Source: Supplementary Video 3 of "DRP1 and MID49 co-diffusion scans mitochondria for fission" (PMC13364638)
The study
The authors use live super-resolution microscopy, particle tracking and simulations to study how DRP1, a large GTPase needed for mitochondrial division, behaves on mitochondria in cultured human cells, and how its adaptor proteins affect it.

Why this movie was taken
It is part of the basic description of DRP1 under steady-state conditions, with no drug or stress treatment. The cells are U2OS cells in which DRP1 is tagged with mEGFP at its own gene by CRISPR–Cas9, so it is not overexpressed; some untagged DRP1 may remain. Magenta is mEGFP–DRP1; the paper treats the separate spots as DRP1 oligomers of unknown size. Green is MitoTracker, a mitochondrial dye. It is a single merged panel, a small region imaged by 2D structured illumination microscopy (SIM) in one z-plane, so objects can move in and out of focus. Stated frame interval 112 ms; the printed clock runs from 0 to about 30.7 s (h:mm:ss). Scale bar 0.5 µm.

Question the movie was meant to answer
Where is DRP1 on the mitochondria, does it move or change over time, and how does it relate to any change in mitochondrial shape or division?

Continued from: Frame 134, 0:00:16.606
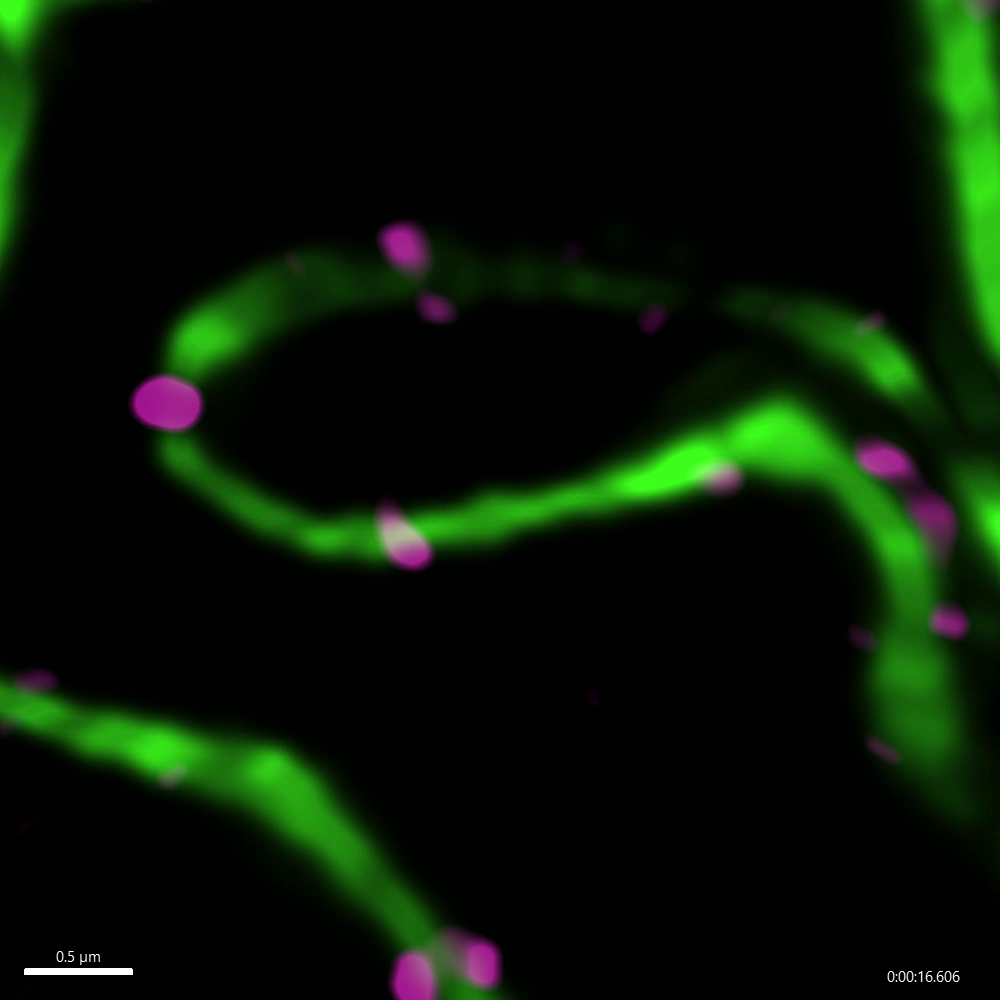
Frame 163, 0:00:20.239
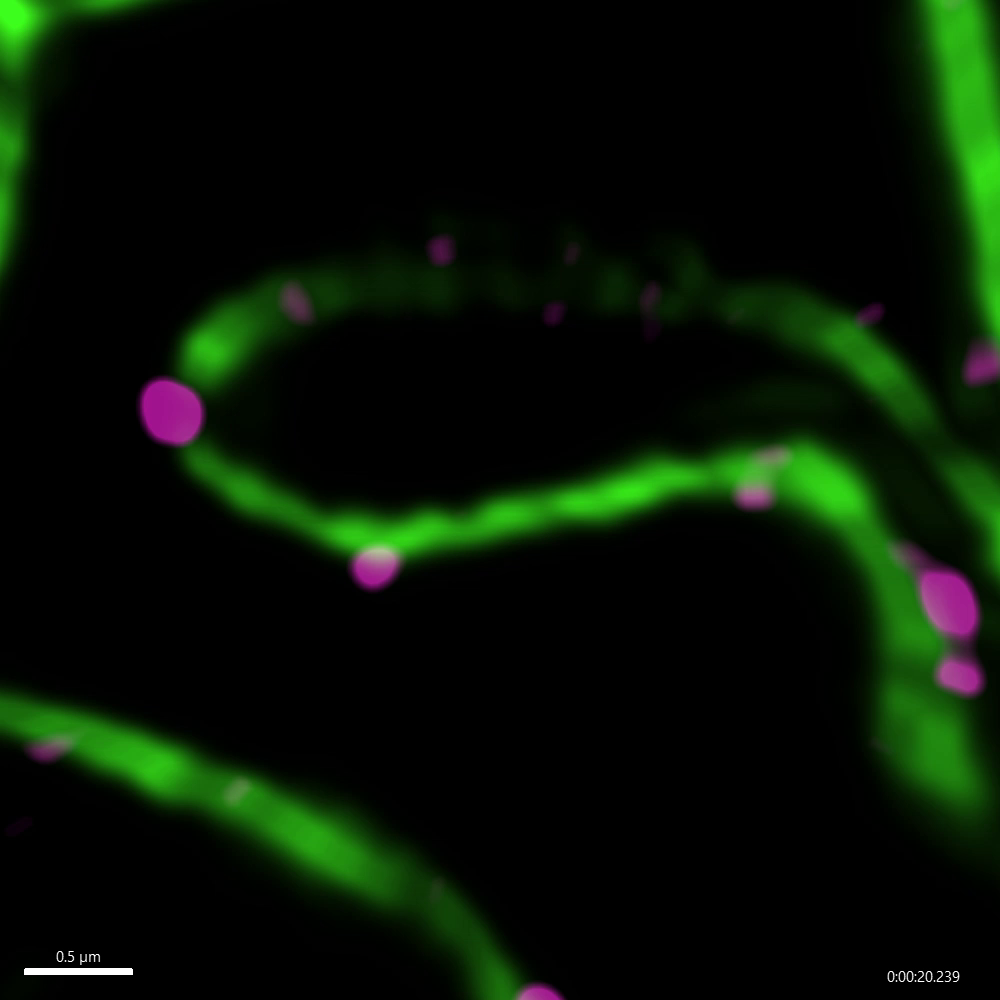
DRP1's fragmentation proves reversible. The shoulder chain rejoins by 17.7 s as a rod about 0.9 µm long, lying along the outer flank rather than around the tubule. It then gathers into a large oval body, leaving a small piece beyond it. This fits neighbouring assemblies sliding together and exchanging material, although subunit transfer is not resolved.

On the thin arm, DRP1 crosses to the inner flank, dims to a thin band across the tubule by 19.0 s, then compacts brightly on the outer flank by 19.7 s, while the arm stays continuous. On the straight tubule, the paired pieces merge by 17.7 s and are then carried toward the edge of view, partly with the tubule itself.

DRP1 on the bend's inner flank extends to the opposite side by 20.2 s. The tubule narrows slightly about 0.2 µm away on the thin-arm side, beside this DRP1 rather than under it, so it is a weak candidate for constriction by the oligomer. Upper-tubule DRP1 dwindles where MitoTracker is dim, so defocus may contribute. Faint MitoTracker again bridges the far-shoulder gap, weakening the case for division there.

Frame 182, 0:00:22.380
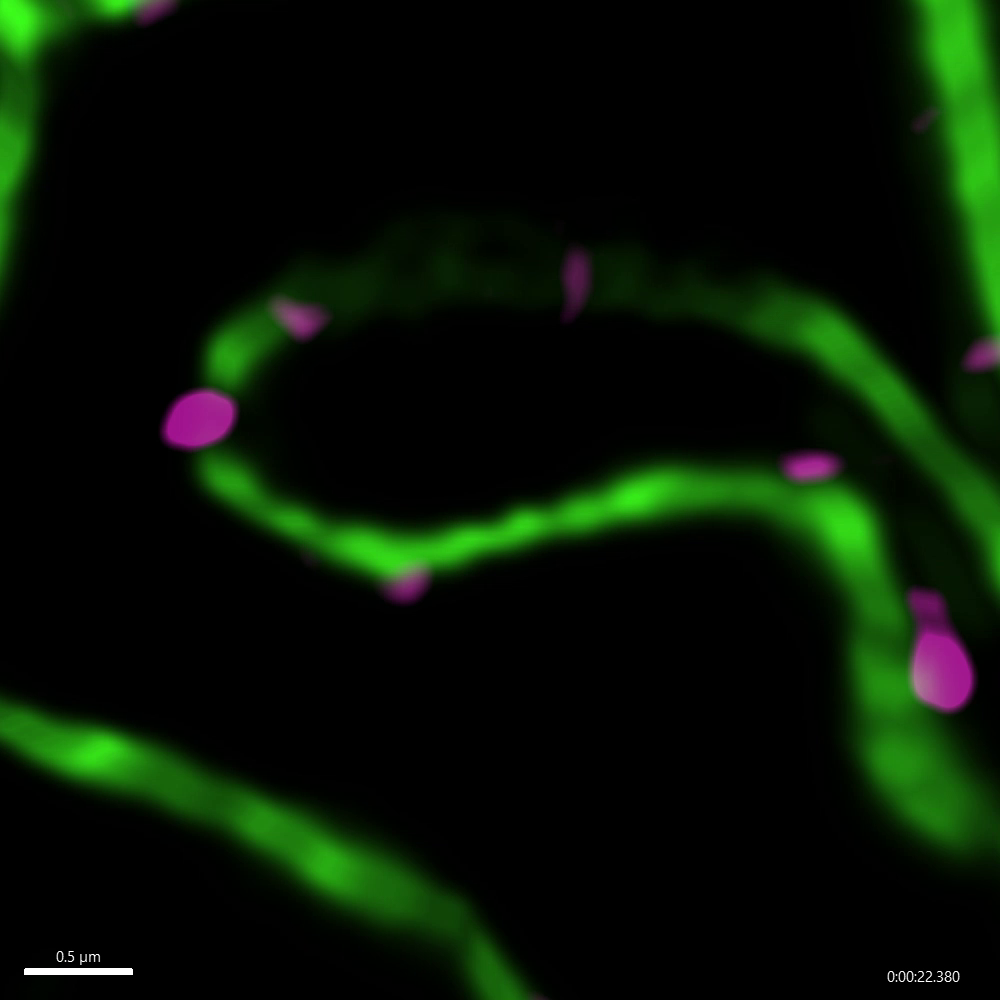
DRP1 leaves one candidate division site and concentrates elsewhere, again without cutting a mitochondrion. At the bend, the inner-flank lobe fades as its outer-flank partner strengthens. By 20.9 s all visible DRP1 is on the outer flank, where it slides toward the shoulder and brightens. The narrowed stretch it leaves on the thin-arm side pinches and dims further until about 21.6 s with no DRP1 on it, then fills out by 22.4 s. The tubule can therefore thin and recover without a visible oligomer there, through stretching or a shift in focus.

The shoulder body fuses with its small neighbour by 20.6 s into a rod, then signal gathers at the far end, leaving a shrinking tail. The bulk thus shifts about 0.3 µm along the flank, through subunit redistribution or sliding.

The tip, its large DRP1 assembly and the thin arm move together by over 0.1 µm, suggesting they remain mechanically linked.

On the dim upper tubule, scattered DRP1 spots give way to a band across it by about 21.4 s, still present at 22.4 s: a new candidate site, though closure is unresolved. Small oligomers vanish from the straight tubule, which stays continuous.

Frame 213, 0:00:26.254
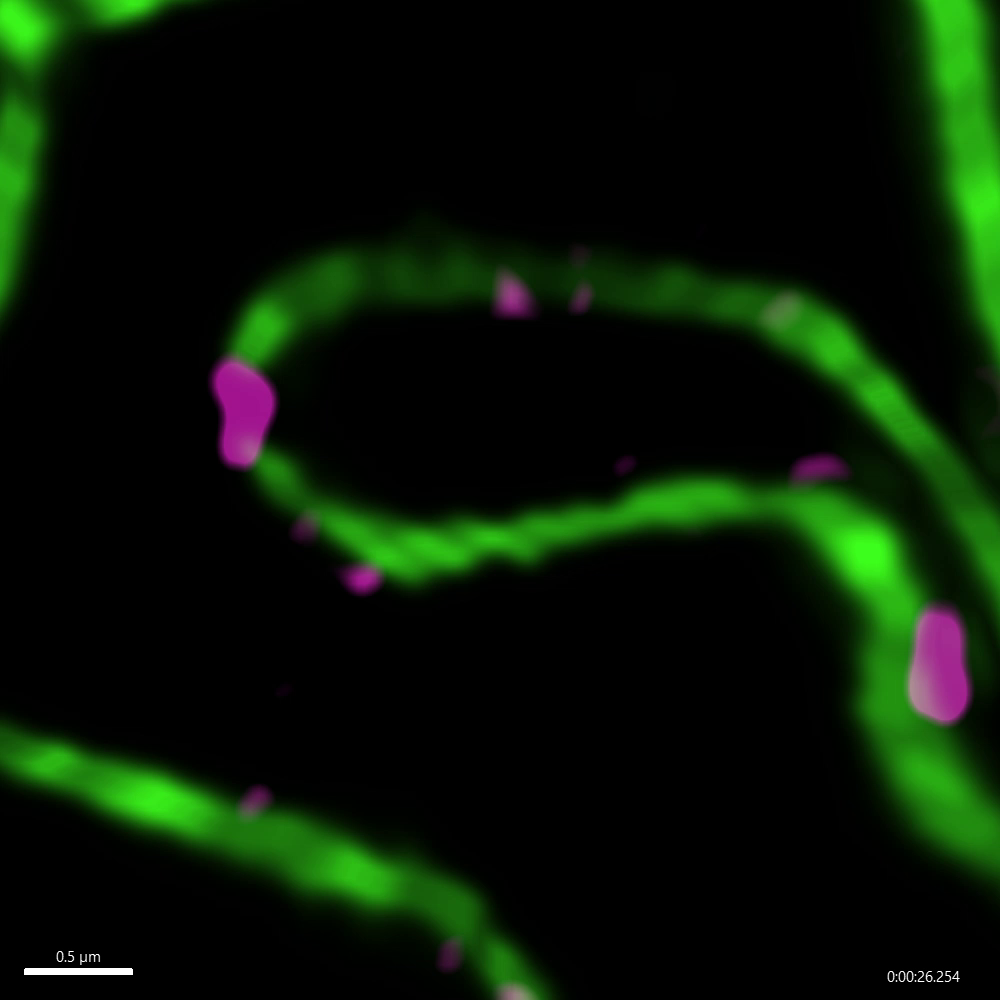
DRP1's large assemblies behave as deformable clusters, separating and rejoining without dividing the membrane. The shoulder body absorbs its tail by 23.1 s, is two bodies beside an intact tubule by 23.5 s, rejoins by 25.4 s and is a rod about 0.6 µm long at 26.3 s. This probably reflects weak, reversible contacts between mobile oligomers.

At the tip junction, the large assembly puts out a brief tail near 23.2 s but is compact again until 25.7 s. It then stretches from about 0.35 to 0.5 µm into a lobed body bridging the tip and thin arm. The area it covers grows by about a third, so it is spreading along a narrow connection, gathering more DRP1, or both. Membrane continuity beneath it is unresolved, so neither constriction nor division is established.

Two bands on the upper tubule prove temporary: one is gone by 23.8 s, and another near the swollen tip crosses by 23.5 s and is gone by 24.6 s. Fresh DRP1 appears on the outer flank by 24.5 s, stretches across and gathers mainly on the inner flank by 26.3 s. MitoTracker is brighter and continuous there, suggesting refocusing and no division.

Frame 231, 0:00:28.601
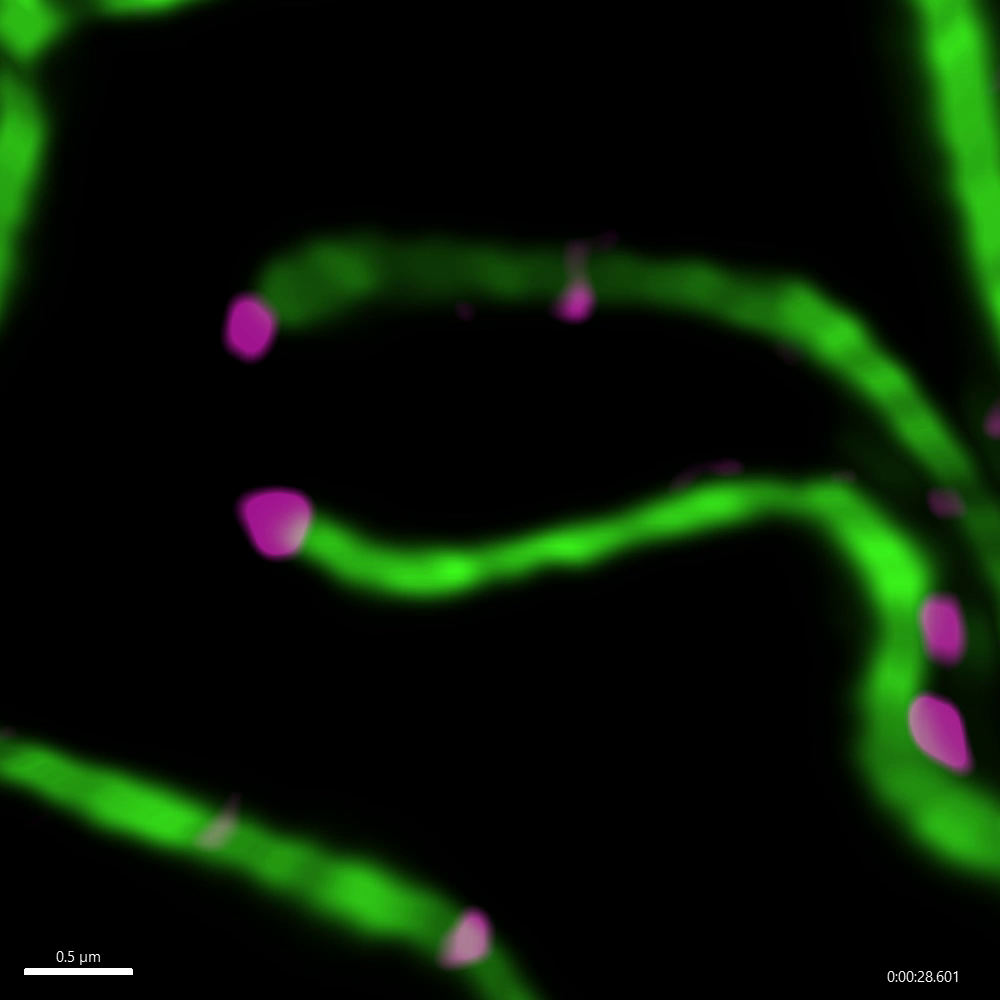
The mitochondrion probably divides at the tip junction, the first convincing separation here. The bridging DRP1 assembly stretches to about 0.7 µm, necks at 26.7 s, and by 26.9 s is two pieces, one on each separated end, with the arm's piece nearly twice as large. The caps move from roughly 0.4 to 0.9 µm apart by 28.6 s, slowing from about 0.35 to 0.15 µm/s, and no MitoTracker bridges them. Such recoil fits release of tension in a thin connection that DRP1 helped sever, although the DRP1 hid the membrane and scission itself is unresolved. The long joint movement of tip and arm shows that something held them together, and a shared membrane is the likeliest link. However, tip and arm looked apart for the first few seconds, so two docked mitochondria parting remains possible.

The freed arm smooths, and faint DRP1 along its flank disappears as its cap broadens, perhaps through gathering.

Splitting alone does not mean division: the shoulder assembly parts by 27.3 s beside an intact tubule. On the straight tubule, DRP1 now spans a narrowing near the bend, a new candidate.

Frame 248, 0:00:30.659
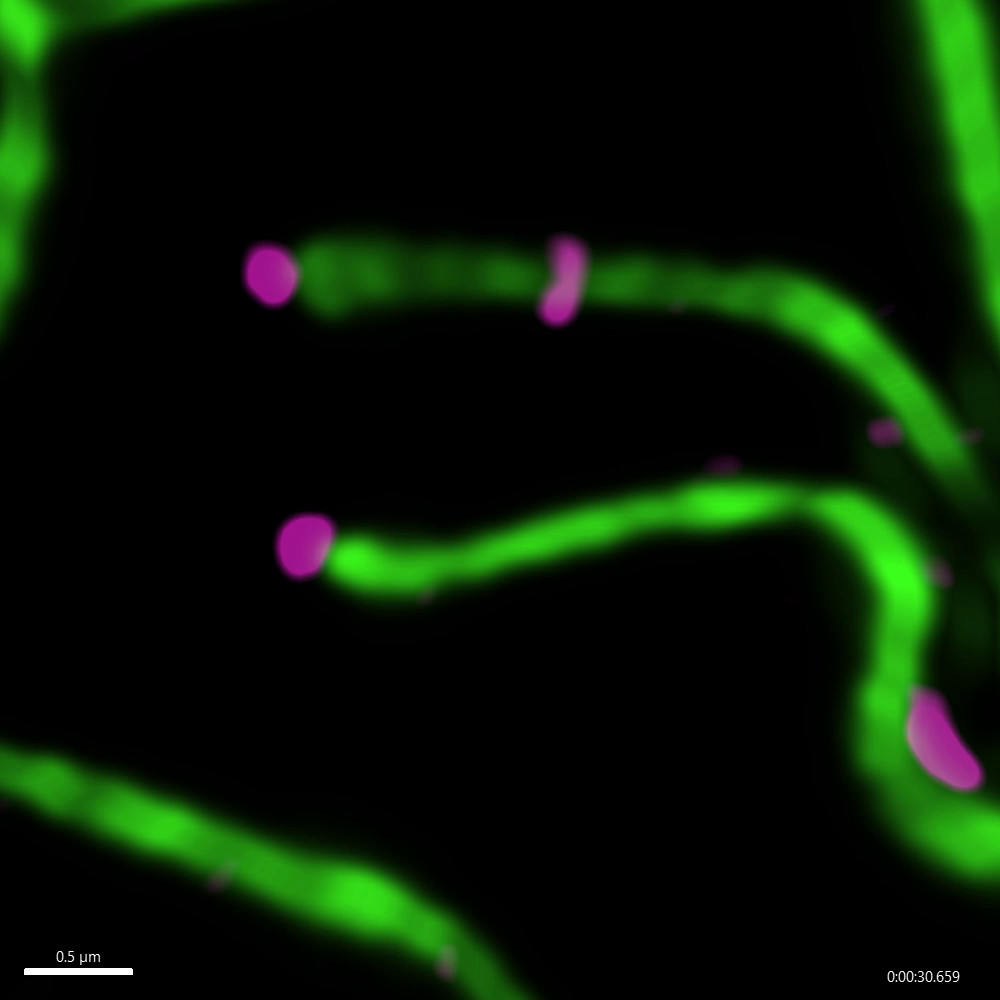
The new mitochondrial ends keep drawing apart, from about 0.9 to 1.25 µm, and have almost stopped by 30.5 s, with no MitoTracker rejoining them, which strengthens the case for division. The arm's tip rounds up and brightens as it shortens, while the upper end straightens, fitting membrane relaxation after tension was released. Each end still carries DRP1 nearly 4 s after the split, though the arm's cap shrinks by about a quarter and nears the size of the other. DRP1 therefore outlasts the cut, as in other U2OS cells (PMC4755738), so a capped tip can mark a recent division. A GFP tag can itself slow DRP1 disassembly (PMC7479153), so untagged caps may last less long.

On the upper tubule, the inner-flank DRP1 spreads across by 29.0 s and becomes an even band by 30.3 s. MitoTracker continues on both sides without clear pinching, so this is an early candidate at most.

Straight-tubule DRP1 at last note's candidate fades to almost nothing by 30.3 s, leaving the tubule intact. At the shoulder, one piece dims while moving toward the crest and the other elongates along the flank. Across these 30 s, DRP1 remodelling was frequent, but only one probable division followed.

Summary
DRP1 is known to assemble on the outer mitochondrial membrane, where closed assemblies constrict the tubule by hydrolysing GTP. In this resting cell, most DRP1 oligomers instead behave as mobile, deformable clusters. They slide along or around tubules within seconds, and they merge, split and regather. Patches on opposite flanks of the thin arm join across it by about 10.4 s and later separate from one flank. The shoulder assembly becomes a chain, then a rod (17.7 s), splits (23.5 s) and reunites (25.4 s), all beside an intact tubule. A straight tubule extends and loses a side branch without visible DRP1 on it (11.8–16.6 s), probably through motor pulling and release. The thin arm first ends just short of a swollen tip, then reaches that tip's DRP1 by about 4.4 s. The large assembly there stays mostly compact while tip and arm move together. It stretches and covers more area from 25.7 s and parts by 26.9 s. The DRP1-capped ends then recoil to about 1.25 µm apart by 30.7 s, so the mitochondrion probably divided there.

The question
The movie answers the question partly. It shows clearly that DRP1 sits on mitochondria as separate oligomers on flanks, across tubules and at ends, and that these move and remodel continually (0, 8.8, 14.8 and 22.4 s). Its link to division is less certain. Many oligomers cross a tubule without cutting it, the branch forms without visible DRP1, and a tubule thins and recovers at the bend with no DRP1 on the thin stretch (20.2–22.4 s). The one probable division occurs at a persistent DRP1 site (26.6–26.9 s), and both ends keep DRP1 at 30.7 s. Ring closure and scission are unresolved. Because tip and arm looked separate until about 4 s, DRP1 may have hidden a contact between two mitochondria rather than a shared membrane. One event in one focal plane cannot establish how often oligomers lead to division.

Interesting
1. The productive assembly was the large, mostly compact one, while smaller oligomers wandered. In other U2OS cells, motile DRP1 spots distort and separate into strands while stable ones do not, and even stable ones need not divide the mitochondrion (PMC4755738). Stable anchoring, perhaps by adaptors or ER, may favour division. Confidence is low, from one event. Tracking many sites with ER and adaptor markers, then depleting MFF or MiD49/51, would test this.

2. MitoTracker was weak or absent under the core of the junction DRP1 from about 4 s, long before the ends parted. The inner membrane may have narrowed or divided first, leaving an outer-membrane link; pulled tubules can lose their matrix in this way (PMC10998583). A tether, a contact between two mitochondria or limited resolution could look the same. Confidence is low. Separate outer-membrane and matrix markers, or correlative electron microscopy, would distinguish these.

3. Both new ends inherited DRP1, but unequally: the arm's piece was nearly twice the other at the split, grew further, then shrank toward the same size over nearly 4 s. Residual DRP1 on new ends, often unequal, is known (PMC4755738), but GFP-tagged DRP1 disassembles slowly and splitting between both ends may be exaggerated by the tag (PMC7479153). I am fairly sure of the inheritance here, but any function, such as delaying refusion, is speculative. Many divisions with a different tag, with photobleaching of the caps, would measure lifetime and exchange.

